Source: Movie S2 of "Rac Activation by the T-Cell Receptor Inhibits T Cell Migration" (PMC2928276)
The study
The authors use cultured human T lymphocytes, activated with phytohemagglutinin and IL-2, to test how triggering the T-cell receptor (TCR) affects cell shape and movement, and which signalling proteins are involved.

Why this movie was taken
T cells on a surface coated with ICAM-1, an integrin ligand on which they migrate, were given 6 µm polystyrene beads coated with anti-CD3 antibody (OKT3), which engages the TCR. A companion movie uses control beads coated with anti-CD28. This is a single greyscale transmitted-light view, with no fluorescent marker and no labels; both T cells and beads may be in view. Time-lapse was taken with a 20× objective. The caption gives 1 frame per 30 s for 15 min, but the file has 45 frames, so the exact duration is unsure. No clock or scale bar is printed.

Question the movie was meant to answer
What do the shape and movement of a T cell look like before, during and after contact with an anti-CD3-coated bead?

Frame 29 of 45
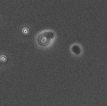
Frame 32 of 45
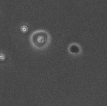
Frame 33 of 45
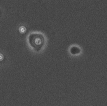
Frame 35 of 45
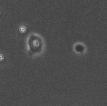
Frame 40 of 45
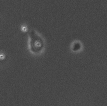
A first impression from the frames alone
The stopped T cell creeps persistently in one direction, then reverses when its front switches sides. The notes treat the shifts after contact as small local movements. Joined up against the stationary beads, the engaged bead follows a smooth path. From about frame 28 to 38 it travels about 1.5 bead widths (roughly 9 µm if beads are 6 µm), and the cell outline goes with it. From frame 38 to 45 it comes back by nearly one bead width. This is about 1.5-2 µm/min at 30 s per frame, against about 15 µm/min before contact. The later part of the outward leg follows the protrusion of frames 33-35, and the return follows the opposite front of frames 36-44. The T cell may therefore keep steering by its front and lose mainly speed, so the response could be a strong slowdown with front switching rather than an arrest. The fully circular stage is clear in only one displayed frame (32). Distances are by eye, and rear retraction explains part of the outline's early shift.

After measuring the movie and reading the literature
Slowed T cell creeps on, then reverses
After binding an antibody-coated bead, the one T cell followed rounded up and slowed about four-fold but did not stop: it crept steadily one way for five minutes, then turned back and stretched onto a second bead.

The question is whether a T cell that has hit an anti-CD3 bead really stops. The one cell in this movie does not, but the claim that it keeps steering by its front failed its test.

Two free beads hold a constant spacing to 0.4 px in frames 14-42. Against them the engaged bead travels 11 px down-left in frames 28-38 and returns about 6 px by frame 45; the uncorrected track agrees. The cell centroid moves 13.8 px out and 11.6 px back, though only 5 px of the return comes before the cell draws in a second bead. Random-direction walks with a free turning point do not reproduce the cell track (0 of 50,000) and rarely the bead track (P = 0.006); a neighbouring settled cell measured the same way looks random (P = 0.89). Both edges advance outward, which excludes rear retraction alone and a bead sliding in a fixed cell. Speed falls about four-fold, roughly from 7-10 to 1.5-2.5 um/min, with scale uncertain by 40%.

Steering: the thin gap in the phase halo points the wrong way in frames 28-32 (cosine -0.64), when over half of the outward displacement accrues, and the right way in 33-37 (0.60) and 38-42 (0.96). Over the whole episode true alignment ranks 3rd of 15 shifts. Front and motion therefore match visibly only later, and the return may be a reach towards the nearby second bead. Cause is untested: the movie has one cell and no actin or membrane marker. In the CD28 control the one bead-carrying cell followed moves about 109 px one way, turns at a collision and goes back, so reversal is not a TCR signature.

The paper already plots the main point: speed after CD3-bead contact is 3, not 0, um/min (Figure 1B). Figure 1C prints this same cell but stops at 660 s, frame 38, just before the reversal and second capture. I found no description of either leg. Nearest elsewhere is PMC5775504: slow kinapse motility on anti-CD3, sharp turns and a move between OKT3-bearing dendritic cells. PMC7049817 describes elongation after a symmetric phase.

So the observation is real, and 'slowdown, not arrest' is right but ordinary. What remains is one case of directional creeping in a near-round cell. Tracking many labelled cells, with and without a nearby second bead, would decide whether it is general.

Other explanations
1. Stage drift or bulk flow: <5%. A/B fixed to 0.4 px, raw track agrees, neighbour shows no such path. Against this: beads shifted relative to each other before frame 13, a third bead in the wider figure shifts against A by eye, and after frame 42 only B, at the image edge, is reference.
2. Bead moves inside a stationary cell: rejected, both edges move.
3. Rear retraction only: rejected outward, SW edge advances 14.7 px.
4. Return leg is a reach towards, or pull on, bead A rather than an autonomous front switch: open, about 50%. The front forms near A, A is displaced from frame 43, and about 6.6 of the 11.6 px centroid return comes after frame 43.
5. Passive wobble or random walk: about 3%.
6. Ordinary turning of crawling T cells, unrelated to the TCR: likely for the reversal itself, since a CD28-bead cell reverses too.

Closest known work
Nearest: PMC5775504 (opened, passages read). Human T cells on anti-CD3/ICAM-1 alternate between stable periods and kinapse motility, with 'drastic turns'; motility continues on anti-CD3 spots; on OKT3-presenting dendritic cells naive T cells protrude in different directions and one shifts to a second dendritic cell. Same: slow motility, changing fronts, move to a second stimulus. Differs: naive cells, fixed spots or dendritic cells, hours; here a PHA blast carries a 6 um bead. Left as new: only steady creeping of a near-round, bead-carrying cell before any front is visible.
PMC7049817 (opened, passages read): symmetric synapses last about 10 min, then elongate before motility resumes. Same: round, elongated, moving. Differs: mouse naive CD4 cells on a uniform antigen surface; here net movement occurs while round.
PMC2928276 (source, opened): population slowdown to 3 um/min.
PMC6743022 (abstract only): kinapse-like and synapse-like contacts in lymph nodes.

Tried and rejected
Rejected: drift, bead-only motion, rear retraction only, random walk. Failed for the reader's claim: front predicts displacement, over the whole episode (rank 3 of 15, bead 5 of 15). My first P values fixed the turning point after seeing the track; replaced by a test that searches it. Outlines at three thresholds agree within about 1 px in most frames of 25-43, worse at open halos (34, 35, 38, 39), and fail at 22-24. S4 whole-cell track unusable (jumps of about 40 px): no claim drawn. S1 bead track was seeded by eye; the frame 10-11 step is a likely mispick.

